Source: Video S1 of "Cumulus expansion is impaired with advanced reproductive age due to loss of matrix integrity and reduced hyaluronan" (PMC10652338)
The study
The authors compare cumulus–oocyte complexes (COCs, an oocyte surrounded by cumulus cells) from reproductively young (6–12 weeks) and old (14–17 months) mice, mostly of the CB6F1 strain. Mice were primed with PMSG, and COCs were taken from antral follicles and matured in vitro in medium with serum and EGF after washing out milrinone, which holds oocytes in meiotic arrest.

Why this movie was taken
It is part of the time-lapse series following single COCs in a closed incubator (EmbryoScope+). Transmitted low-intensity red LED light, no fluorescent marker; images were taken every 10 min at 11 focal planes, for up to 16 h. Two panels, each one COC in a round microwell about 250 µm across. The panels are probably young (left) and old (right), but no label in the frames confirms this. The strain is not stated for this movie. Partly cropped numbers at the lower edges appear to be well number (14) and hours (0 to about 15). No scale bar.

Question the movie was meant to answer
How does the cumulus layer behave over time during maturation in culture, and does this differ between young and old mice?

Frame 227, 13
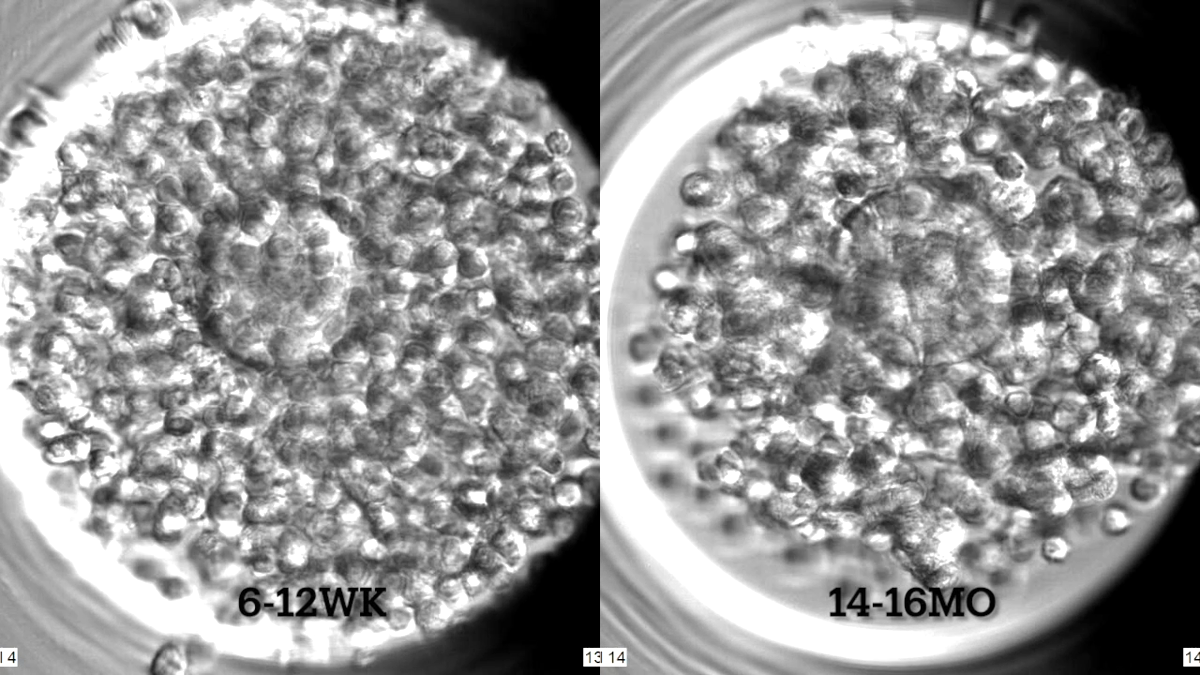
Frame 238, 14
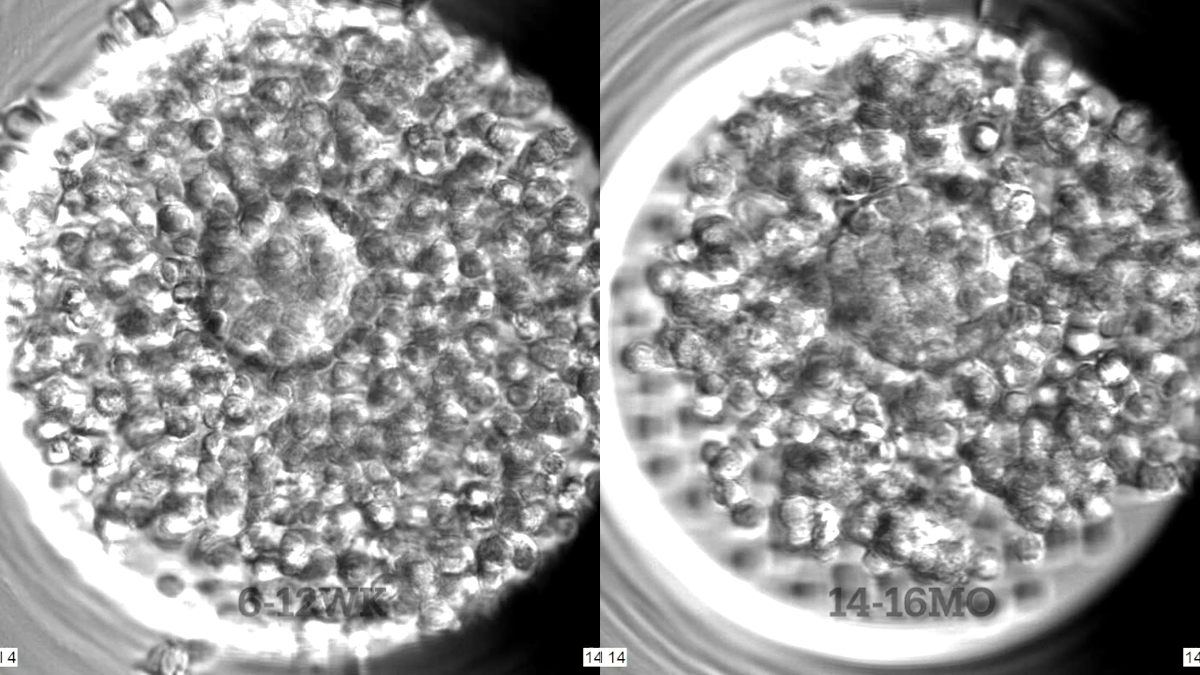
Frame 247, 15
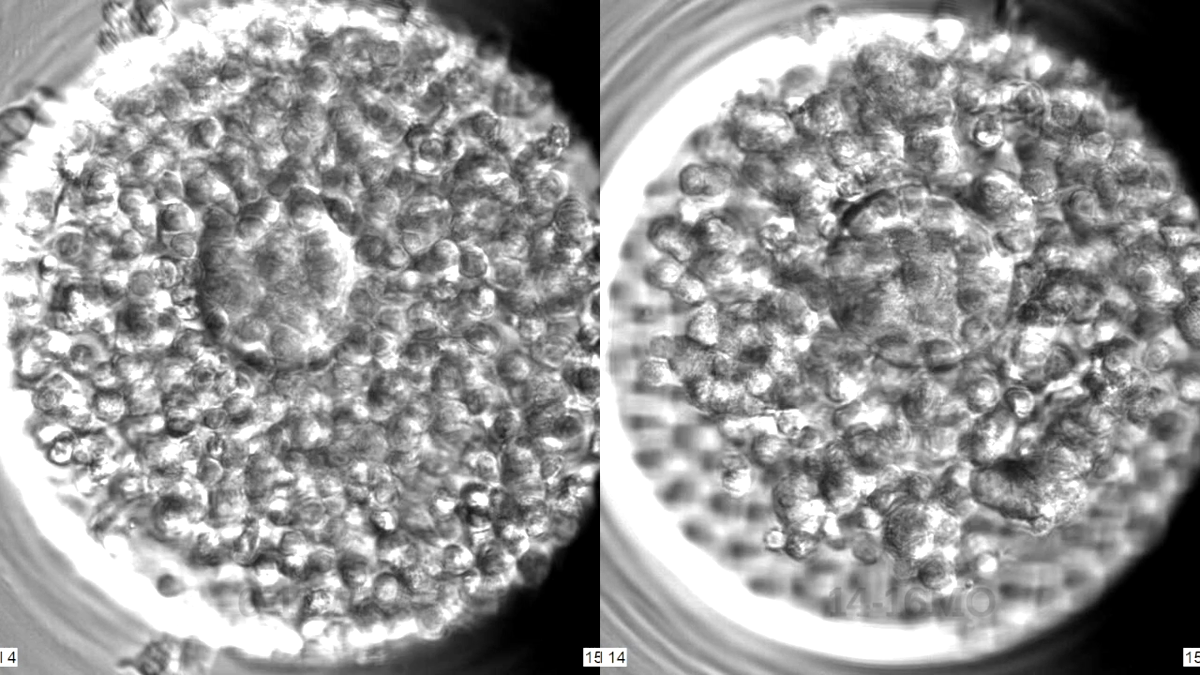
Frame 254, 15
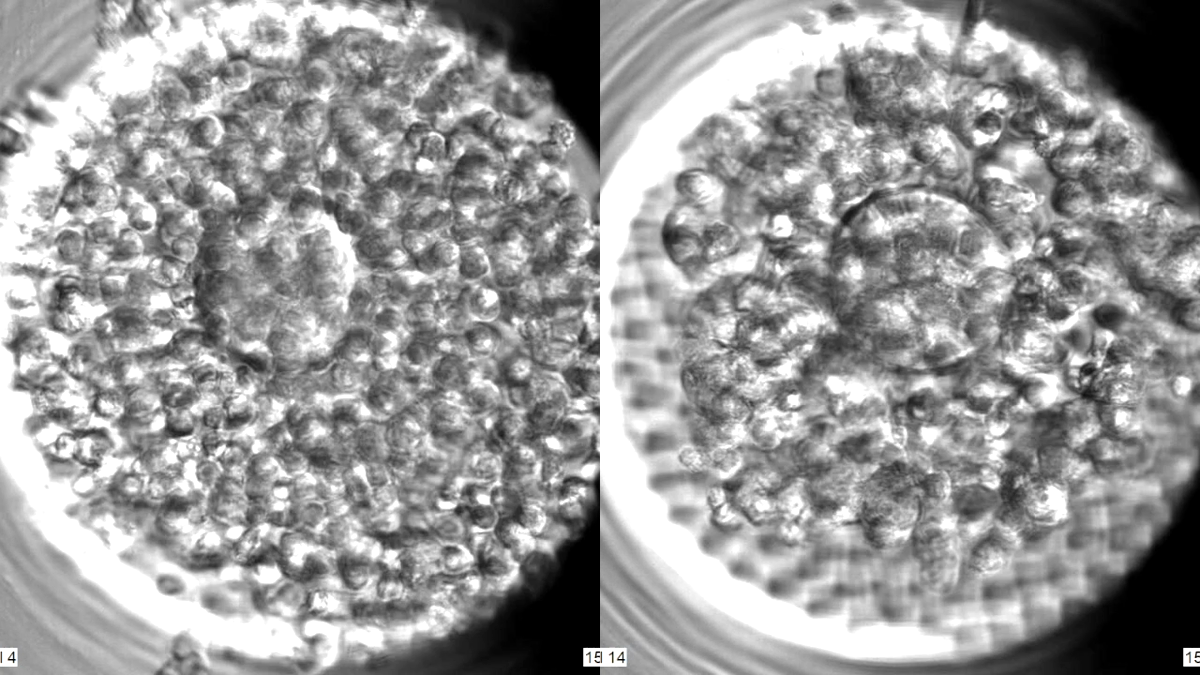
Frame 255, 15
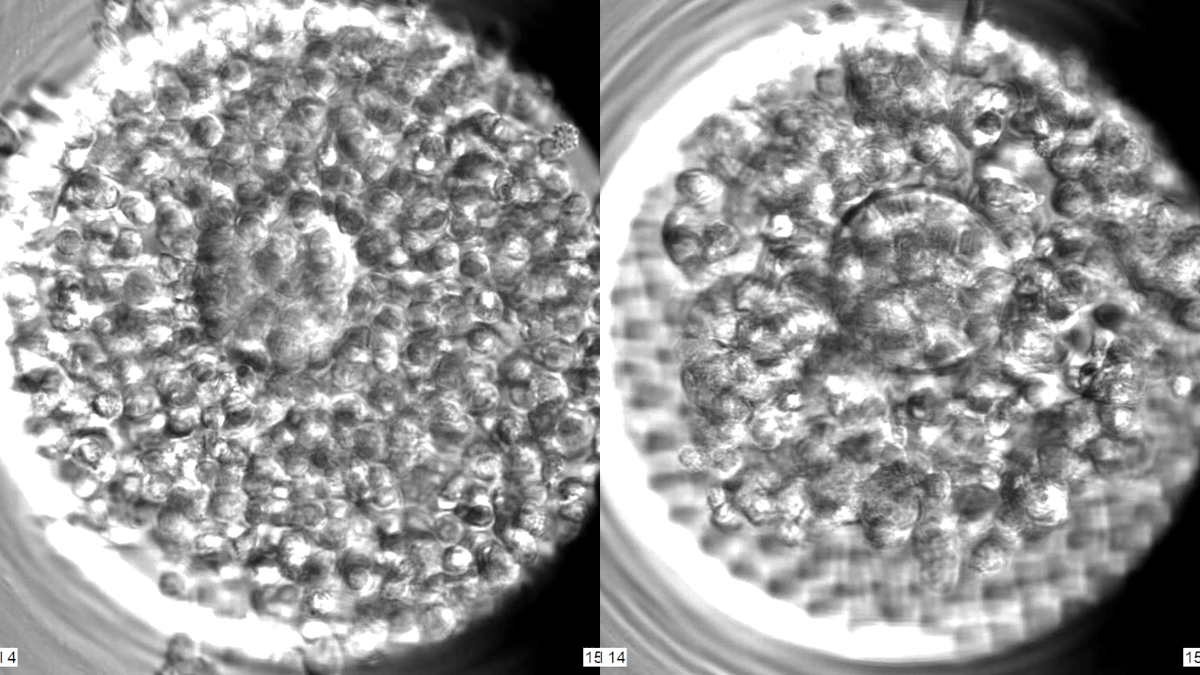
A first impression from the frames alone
Late loss of cohesion after normal-looking expansion: the old coat breaks into lumps while its cells move onto the floor. Seen: both coats widen similarly until about 8-9 h. From about 13 h, blurred round cells appear on bare floor beside the old complex, its lower border draws back, and the coat parts into lumps and gaps. The young coat stays continuous to its wall. Known: a cumulus matrix needs crosslinked hyaluronan as well as hyaluronan synthesis, and blocking proprotein convertases gives normal early expansion followed by cell detachment after about 12 h (PMC13419792). Inference: the old complex may fail in holding its matrix together more than in making it. Expansion size scored at one time would miss this. With one complex per age, and only the young one supported by its wall, this is a hypothesis about age.

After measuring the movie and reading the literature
One old egg's cell coat falls apart late
In one film with a single egg of each age, the cell coat around the old mouse's egg swells well, then after about 13 hours breaks into shifting clumps while loose cells cover the floor; the young mouse's coat stays still, although it shed cells onto the floor in its first hours.

This rests on one complex of each age, so it cannot say anything about age by itself. The tests that a cause would need (many complexes, wide wells, a matrix stain over time, a viability stain) cannot be run on this film.

A cumulus coat must swell with hyaluronan and then hold its cells together. In this film the single old complex does the first and then fails at the second. Labels identify the panels. With repeated frames removed, both coats advance on the free flank until about 8 h. I then asked how well each patch of coat can be recognised in the next image. Between frames 150-200 and 225-255, the score fell by more than 0.1 in 28 of 52 old patches and 1 of 52 young ones. The old median slid from about 0.75 to 0.57, gradually; the young held at 0.86-0.88. Patches also sheared past one another more in the old, 1.4 to 4.4 px. Structure at the scale of several cells doubled in the old lower coat, 0.27 to 0.54, and stayed at 0.27-0.29 in the young, agreeing with the lumps seen by eye. An earlier patchiness index did not pick them up. Fixed fringes around the well stayed stable.

Two parts of the first reading fail. The lower border does not clearly draw back. And floor cells are not peculiar to the old complex: the young one shed them from about 1 h, before its coat grew over them.

Late weakening of the matrix is the best account but is inferred. By endpoint tests the source paper shows that old complexes have more porous matrix, less hyaluronan, less of several crosslinking genes and more Cemip and metalloproteinases. A preprint reports normal expansion and then detachment from 12 h when proprotein convertases are blocked, an analogy only. Less hyaluronan in old complexes means "holding rather than making" is not separated.

Crowding is a serious rival. The young coat is packed in its well, and the crowded upper part of the old coat held, 1 of 10 patches falling clearly against 27 of 42 elsewhere. The old right flank, also at the wall, nevertheless broke up. Cell death and ordinary late migration remain open.

The authors plot expansion to 12 h and, in the text I read, do not describe the break-up. Matrix weakness with age is their conclusion. What is left as new is when and how one living old coat came apart: a reason to rescore existing 12-16 h recordings.

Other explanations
Percentages are overlapping judgments.

1. Wall support and crowding. FOR: the young coat fills its well by about 10-11 h; in the old, the crowded upper part fell clearly in only 1 of 10 patches against 27 of 42 elsewhere. AGAINST: the old right flank also reaches the wall yet falls to 0.55. Not separable here; about 30% as the main reason the two panels differ.

2. Ordinary late cumulus motility and adhesion. FOR: migration is cited as peaking at ovulation (Akison, in PMC9562117), and young cells spread on the floor from 1 h. AGAINST: the young coat itself stays rigid to the end. About 30%, overlapping with matrix failure.

3. Poor health or death of this complex. FOR: dark bodies among lumps near frames 251-254. AGAINST: many cells stay round and sharply outlined. No viability stain; about 20%.

4. Smaller starting coat: the authors note fewer cumulus layers in old COCs, so matrix may be thinned sooner. About 20%, acting through 1 or 2.

5. Focus, drift, repeated frames: fixed fringes stable, repeats removed. Under 3%.

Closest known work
Nearest for material: PMC10652338 (source; opened). Same: old COCs have weaker, more porous matrix. Differs: endpoint only.

Nearest for time course: PMC13419792 (preprint; opened). Same: same incubator, normal early expansion, then detachment from about 12 h with cells moving to the well edge. Differs: drug-treated, not aged; cells disperse and velocity rises rather than forming lumps. My keyword search of it surfaced no aging comparison.

PMC10239409 (opened in part): 80 young, 44 old COCs in the same system, expansion rate not different by age, 12 h fully observable in 39 of 44 old. No late break-up in the passages read, and its videos were not available; this is a caution, not a refutation, since scoring centred on 12 h.

PMC9562117 (opened in part): young kinetics, slowing after 8 h.

PMC4661386, PMC3507621 (search abstracts only): heavy chains, TSG-6 and PTX3 stabilise cumulus matrix.

LEFT AS NEW: the timing (from about 13 h) and look, in one living old complex, of a coat breaking into lumps.

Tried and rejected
- Lower-border retreat: not beyond scatter; area behind the label excluded.
- Floor-cell area: finds the young early floor cells, misses most of the late old sheet.
- Texture patchiness for lumps: negative, old 0.269 to 0.259, young 0.227 to 0.222. The later spectral test was positive; both are reported, and the spectral bands were chosen after seeing the lumps.
- Autocorrelation half-width: only a small rise in the old, 7.6 to 8.8 px; young 7.9 to 6.8.
- Radial kymographs: good for expansion, unsteady for the late old border.
- Focus or drift as the cause: rejected.
- First blur maps: saturated, unused.

